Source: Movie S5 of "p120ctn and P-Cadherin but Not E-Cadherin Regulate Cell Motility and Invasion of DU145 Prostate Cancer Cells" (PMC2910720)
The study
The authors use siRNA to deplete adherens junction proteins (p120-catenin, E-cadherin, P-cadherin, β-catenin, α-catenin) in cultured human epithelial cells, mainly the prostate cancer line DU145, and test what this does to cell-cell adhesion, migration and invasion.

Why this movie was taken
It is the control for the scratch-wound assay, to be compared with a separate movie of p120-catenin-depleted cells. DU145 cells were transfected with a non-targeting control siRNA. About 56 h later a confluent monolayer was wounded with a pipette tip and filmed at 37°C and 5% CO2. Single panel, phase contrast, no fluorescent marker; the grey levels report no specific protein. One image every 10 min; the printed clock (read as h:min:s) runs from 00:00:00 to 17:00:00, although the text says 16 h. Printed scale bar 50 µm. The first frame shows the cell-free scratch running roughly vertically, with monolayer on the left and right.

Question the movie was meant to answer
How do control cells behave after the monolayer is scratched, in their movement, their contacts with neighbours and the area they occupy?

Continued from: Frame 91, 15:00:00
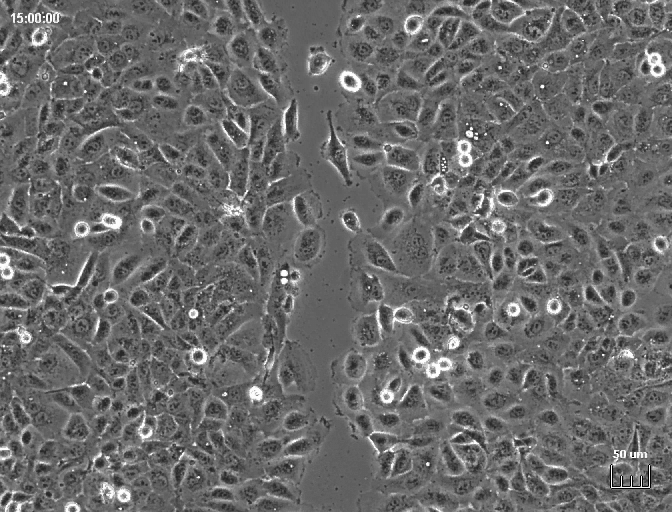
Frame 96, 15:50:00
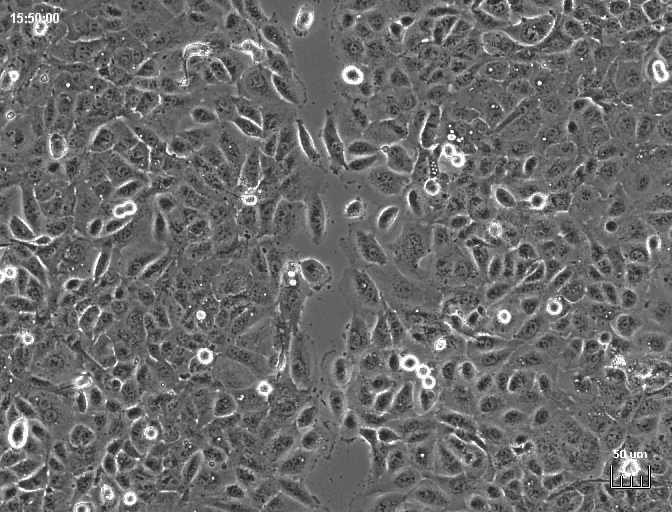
The control sheets have now met across the lower wound. Opposing lamellae closed the last 10–20 µm by about 15:30, and the fronts now abut along roughly 80 µm, leaving separate free pockets above and below. In other epithelia, meeting lamellae form new cadherin contacts and stop protruding; here the contact has lasted about 20 min, but whether junctions are forming cannot be seen.

At the upper left, the edge spindle rounded by 15:30 and respread by 15:40 without dividing, so its rounding was a brief loss of attachment during crawling. It now lies within 10–20 µm of the long loose cell, which has shortened and appears to touch right-edge cells. Another loose cell moved about 60 µm along the gap.

At mid-left, a broad leader slid about 35–40 µm along the margin, while the cell above it lengthened. At the lower right, one edge cell rounded and probably divided by 15:30, then flattened. A round cell farther up also flattened into the right margin.

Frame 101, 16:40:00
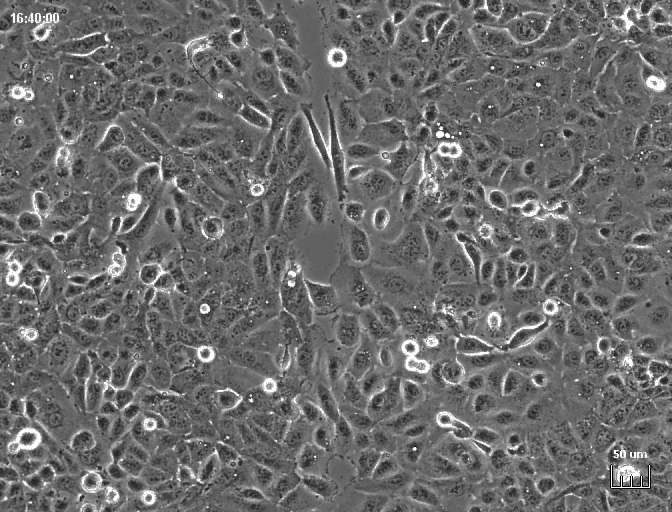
The control sheets are now sealing the wound by lengthening the seam from their first contact, a zipper-like closure. That contact has lasted over an hour and grown from about 80 to over 200 µm. As opposing lamellae met, the lower pocket shrank to a hole about 30–40 µm wide, and the mid-left broad leader met the right front by about 16:20. Cells along the seam do not visibly pile up or pull back, consistent with contact inhibition and new cadherin junctions, though the latter remain a guess.

Above, a larger pocket and a narrow channel persist. Between them, the upper left edge spindle and the long loose cell have stretched side by side, the latter to roughly 140 µm, and now touch. Their contact helps bridge the gap, although earlier touches here were brief. The large round cell drifted about 30 µm, still unspread.

In the left sheet, one cell became a pair by 16:00, then blebbed, probably during cytokinesis. Another rounded by 16:20 and is now ragged and two-lobed, probably dividing too. Neither opened a lasting gap.

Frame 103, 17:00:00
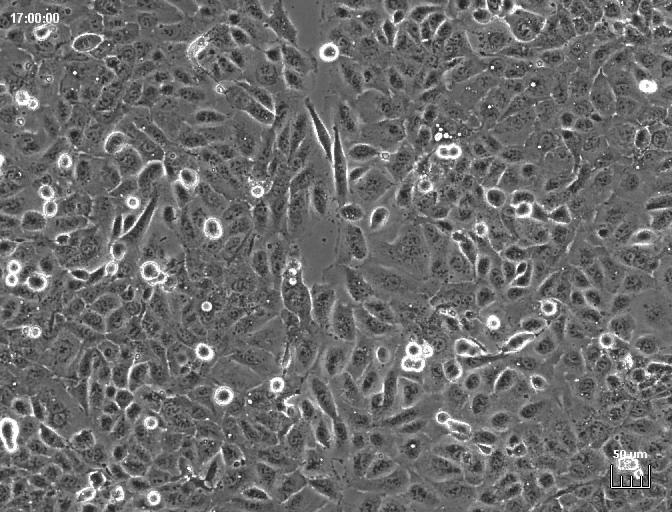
The control sheets are completing closure along the lower wound. The remaining hole shrank to about 25 µm by 16:50 and is now a sliver roughly 10 µm wide, ringed by lamellae from both sides, while the seam above it is hard to tell from neighbouring cell borders. The mid-left leader lost its bright free edge and narrowed against the right-hand cells, consistent with protrusion stopping on contact. New cadherin junctions probably explain the stable seam, but cannot be seen here.

Closure remains incomplete above, where a pocket about 40 µm wide and the upper channel persist. Between them, the long loose cell drew in its upper end, shortening from about 140 to 90–100 µm, yet still touches the left spindle.

Division continues without opening gaps: one left-sheet cell became a pair by 16:50, and another rounded within 10 min, probably entering mitosis.

Over the movie each front covered roughly 15–20 µm/h on average. These control cells closed most of the wound by collective migration plus spreading, while division added cells and edge contacts stayed remodelable.

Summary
DU145 cells remain an epithelial sheet while they close the wound. Junctions presumably hold neighbours together, while actin-driven lamellae at the free edge pull forward and the rows behind follow. At 00:00 the sheets faced each other across about 500–650 µm. The fronts first advanced at 30–35 µm/h, then at a fairly steady 15–18 µm/h, unevenly along each edge. Cells 60–200 µm behind moved wound-ward at about 12–18 µm/h throughout. Edge contacts loosened and re-formed (02:40–03:50), and some cells detached. Cells divided throughout, usually without opening gaps, although divisions at the upper right edge (10:30–11:20) cost about 40 µm, partly regained by 12:00. A few cells probably died, but several ragged, blebbing cells proved to be dividing. Opposing lamellae met in the lower wound by about 15:30, and the seam then lengthened like a zipper. At 17:00 the lower wound was closed but for a sliver about 10 µm wide; a pocket about 40 µm wide and an upper channel remained, with two stretched cells touching between them.

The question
The movie answers this partly. Movement is clear: control cells advance as connected sheets, with followers moving alongside leaders, and nearly close the wound (05:50, 10:30, 13:20, 17:00). Most cells keep their neighbours, but edge contacts are dynamic and several loose cells lack lasting adhesion (13:20–14:10). Phase contrast cannot show whether cadherin junctions re-form at the seam. Cell cover rises from roughly one third of the field to over 99%. After 01:40, followers move at about two thirds to nine tenths of the front's speed, so most of the gain is cells moving in as a sheet. The remainder is spreading plus division, whose shares, like the area per cell, were not measured. The role of p120-catenin rests on comparison with the knockdown movie. There the wound started narrower and closed sooner, with more spindle-shaped cells and gaps between them; one movie each does not settle a difference in speed.

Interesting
1. Mitosis temporarily weakened the front at the upper right (10:30–12:00), whereas interior divisions left no gap. Edge cells may lose traction when they round. The retreat is clear; its cause is fairly likely. Test with a nuclear marker and traction force microscopy, with and without blocking mitotic entry.

2. Cells outside the right margin repeatedly spread, rounded and touched the edge without lasting attachment. Two of them followed the escapee's division at 07:20. Delayed integrin or cadherin recovery after mitosis is possible, as is local substrate damage. Not every rounding was mitotic: a left-edge leader rounded at 04:40 and re-adhered undivided from 06:10. I am confident of the behaviour, less so of lineage or cause. Test by lineage tracking with E-cadherin and focal adhesion reporters on fresh matrix.

3. The fronts advanced fastest in the first 100 min, when followers moved at only about half the front's speed. Spreading of packed edge cells into free space may therefore add to crawling early on, or wound signals may fade. The slowing is fairly certain, the cause a guess. Test by varying initial density, measuring cell area and tension, and comparing scratch wounds with barrier removal.

